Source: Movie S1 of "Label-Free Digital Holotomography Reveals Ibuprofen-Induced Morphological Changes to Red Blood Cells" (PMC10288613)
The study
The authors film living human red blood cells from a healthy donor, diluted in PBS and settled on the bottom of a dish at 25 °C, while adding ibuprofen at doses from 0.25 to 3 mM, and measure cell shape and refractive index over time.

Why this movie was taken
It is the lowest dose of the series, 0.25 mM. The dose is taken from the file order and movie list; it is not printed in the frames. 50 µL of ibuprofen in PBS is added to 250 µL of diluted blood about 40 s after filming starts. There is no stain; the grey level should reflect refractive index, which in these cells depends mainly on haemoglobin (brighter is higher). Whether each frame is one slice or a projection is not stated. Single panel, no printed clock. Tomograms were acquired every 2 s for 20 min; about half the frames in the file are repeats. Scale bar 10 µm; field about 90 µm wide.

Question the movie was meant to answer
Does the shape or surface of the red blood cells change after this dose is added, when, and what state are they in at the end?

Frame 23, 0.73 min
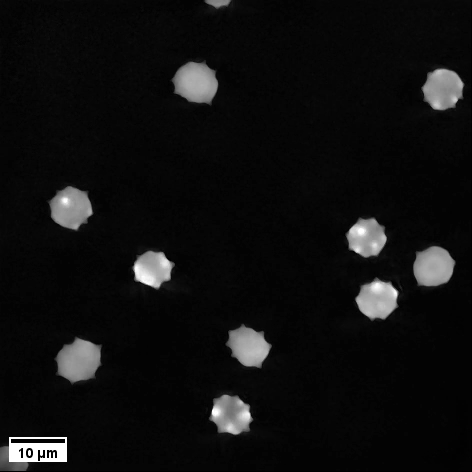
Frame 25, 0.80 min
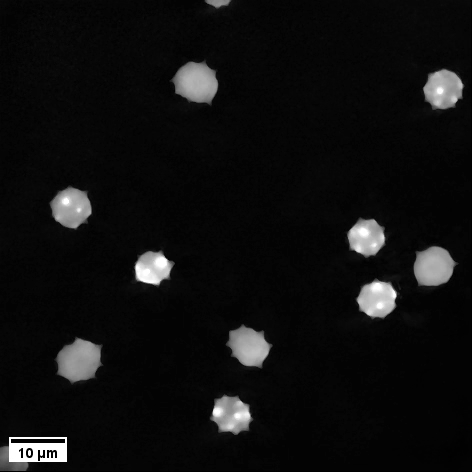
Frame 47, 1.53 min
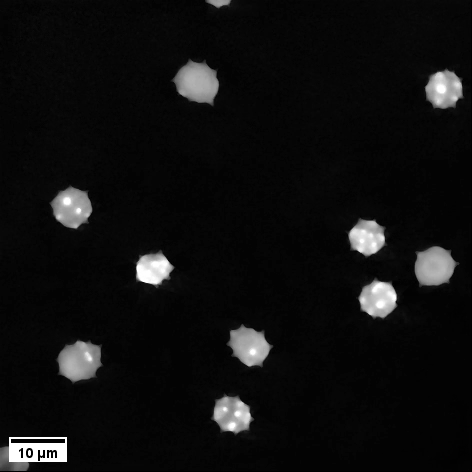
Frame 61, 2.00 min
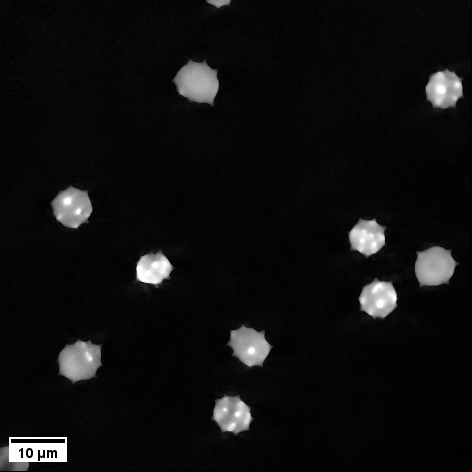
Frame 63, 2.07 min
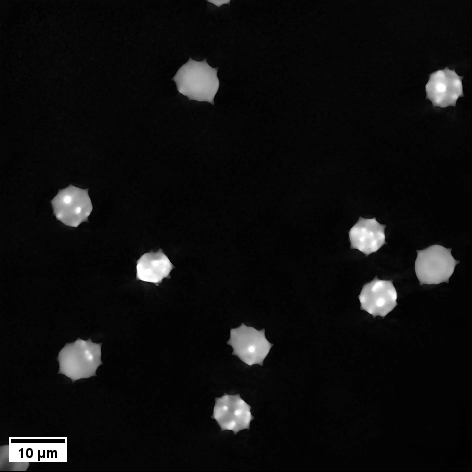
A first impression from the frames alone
The first face bumps to form tend to be the last to go, as if the membrane keeps a positional memory. Seen: several face bumps that appear early lie close to the bumps that remain late. The far-edge cell gains a near-central spot by 0.80 min and ends with one near-central spot. The leftmost cell's two spots (0.73 and 0.80 min) match its two final ones. The broad cell's first spot and its final bump occupy the same sector. In the lower cell of the pair, the inner bump and rim patch visible at 0.80 min match those at 10 to 19 min. In the lowest cell, the last bump sits near an early strong spot. Bumps that appear later, at 1 to 2 min, disappear first. Known: spicule number and spacing are usually explained by bilayer bending against spectrin elasticity, which in a uniform membrane does not fix where a spicule sits. Inference: early bumps may mark sites with a weaker or sparser skeleton, a distinct lipid composition or local contact, or may simply grow largest and so survive longest. The notes describe persistence but not this ordering.

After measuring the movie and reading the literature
Red cell spikes keep their places, not order
In 32 of 43 red blood cells given ibuprofen, the spiky outline at least loosely followed slight bulges that the cell already had before the drug, but a spike that formed first was not reliably the last to disappear.

The claim is that the first bumps to form on a red cell after low-dose ibuprofen are the last to go, as if the membrane remembers places. The tests that would settle it (3D tracking, a second dose after washout, skeletal labels) cannot be run here, and the one that could be run, birth against death rank, came out against it. I separated order from place.

Order fails as a rule. Three of five named cells fit: the leftmost cell's two spots (0.73 and 0.80 min) and the far-edge spot last to 20 min, the lower pair cell's inner bump to 19.7 min. The broad cell's first spot splits into a ridge from which one lobe survives. The lowest cell's last bump is preceded by rim bumps that vanish earlier. In 3 of 7 cells with several tracked bumps the survivor was not first-born. Across the movie, pairs for and against were 57 and 64 (p=0.67). One pooled subset of 15 reached p=0.03, but the partial correlation with brightness held constant was only -0.11 and -0.06. Samples are small, so a weak effect remains possible.

Place is another matter, at the rim. The outline before drug resembled the fully spiculated outline in 32 of 43 cells over four fields (r>0.3), with means above a rotation null in every field; 11 cells did not, three being negative. Singly, only 5 of 10 main-movie cells passed. In the low-dose fields different cells did not resemble one another, and relief was amplified on average, though not in every cell, which argues against a static optical pattern. Spicules kept as corners to 20 min lay on pre-drug bulges and were taller; that contrast is partly circular, since a recovering cell returns to its resting outline. Onset also predicts the end beyond the resting outline.

What is seen is a cell-specific match of outlines. What is untested is why: pre-existing crenation, skeletal reference shape, lipid patches or contact. 'Weaker spectrin' has no evidence here, and I did not show that face bumps follow pre-drug relief. Cells that do not turn also help bumps stay put. Size may contribute, but early brightness barely predicts survival.

The paper describes spicules forming, merging, splitting and dissolving in one 0.25 mM cell, a warning against equating late bumps with early ones. I found no ordering or site memory in Figs 4 and 5, the text passages or the keyword-searched supplement; supplementary Figs S4-S5 were not viewed. Searches found mechanics models and lipid-domain work, no direct match. Classical reports of crenations returning to the same sites are recalled, not verified, so I score this a new case of a known kind.

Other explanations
1. Reader's rule, first born last to go. For: 3 of 5 named cells; pooled subset 34 v 13, p=0.03. Against: null over the main movie, 3 of 7 cells contradict it, no partial correlation. About 15%.

2. Size only: largest survive longest. For: maximum brightness goes with late death, 56 v 18 pairs, p=0.004 at r<=14.5 px, pooled; kept outline spicules are taller. Against: in the main movie alone 15 v 9, p=0.22; maximum is partly circular with lifetime; brightness at 2-3 min barely predicts death (rho -0.06 face, 0.18 all); brightest bumps clip at 255. Contributor, about 45%.

3. Pure persistence: cells are stuck and do not turn, so bumps stay. For: small drift, straight azimuth tracks. Against: does not explain why the PRE-drug outline predicts spicule azimuths; some spots drift up to 1 µm. Contributor, about 60%.

4. Slight crenation before the drug (contact or storage), amplified by it. For: several cells are polygonal at frame 1; the paper reports echinocytes on glass and after storage. Against: weaker but present in round cells. A form of the best explanation, about 50%.

5. Static optical pattern fixed in the field. For: cells do not move, relief is sub-pixel, some slopes are below 1. Against: mean slopes above 1, no shared pattern between low-dose cells. About 10%, higher in the roundest cells.

6. Projection or slice effect: rim relief is seen first, face bumps on one side only. Cannot be removed in 2D; limits every face-bump birth time.

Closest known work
Nearest opened: PMC10288613 (source). Same cells; spicules form, move, merge, split, dissolve. Left as new: the cell-specific match of pre-drug and spiculated outlines, and the negative ordering test.

PMC6474605 (opened by keyword): area-difference and skeletal-elasticity model; defines echinocyte I as a disc with rim undulations, which fits rim relief at onset. Differs: no real cell's site memory.

PMC9132841 (opened by keyword): model imposing spicules on set shapes; no site memory in the passages.

PMC5487352 (opened; only the abstract passage returned): cholesterol-rich lipid domains gather in high-curvature areas and mark vesiculation sites in stored cells. Same idea that membrane places differ; no drug spicules followed in time.

PMC10813235 (not opened, abstract only): lipid domains and Piezo1 with echinocyte change.

Leads from memory, not tested: crenations returning to the same sites on repeated cycles (Furchgott; Bessis) and Fischer's rim/dimple shape memory; searches did not retrieve them. Mukhopadhyay et al. 2002 (PMC1301974) seen only as a reference in a check.

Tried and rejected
First tracker (LoG sigma 2, single threshold) missed the far-edge central bump until 2.13 min because it is clipped and broad; replaced by sigma 2.5 with hysteresis. The second tracker at 0.74 R admitted rim features and fragments, so results were split by radius; its printout was cut off in the other movie. Drift was only 2-5 px including shape change; decoded frames are not repeats. Shared anisotropy rejected for the low-dose fields (other cells about zero). Static additive pattern as sole cause rejected on mean slopes, not in every cell. Pooled ordering p=0.03 not accepted: one of 15 subsets, lost with brightness control. Size as a clean predictor also not established: amplitude at 2-3 min gives rho -0.06 (face) and 0.18 (all).

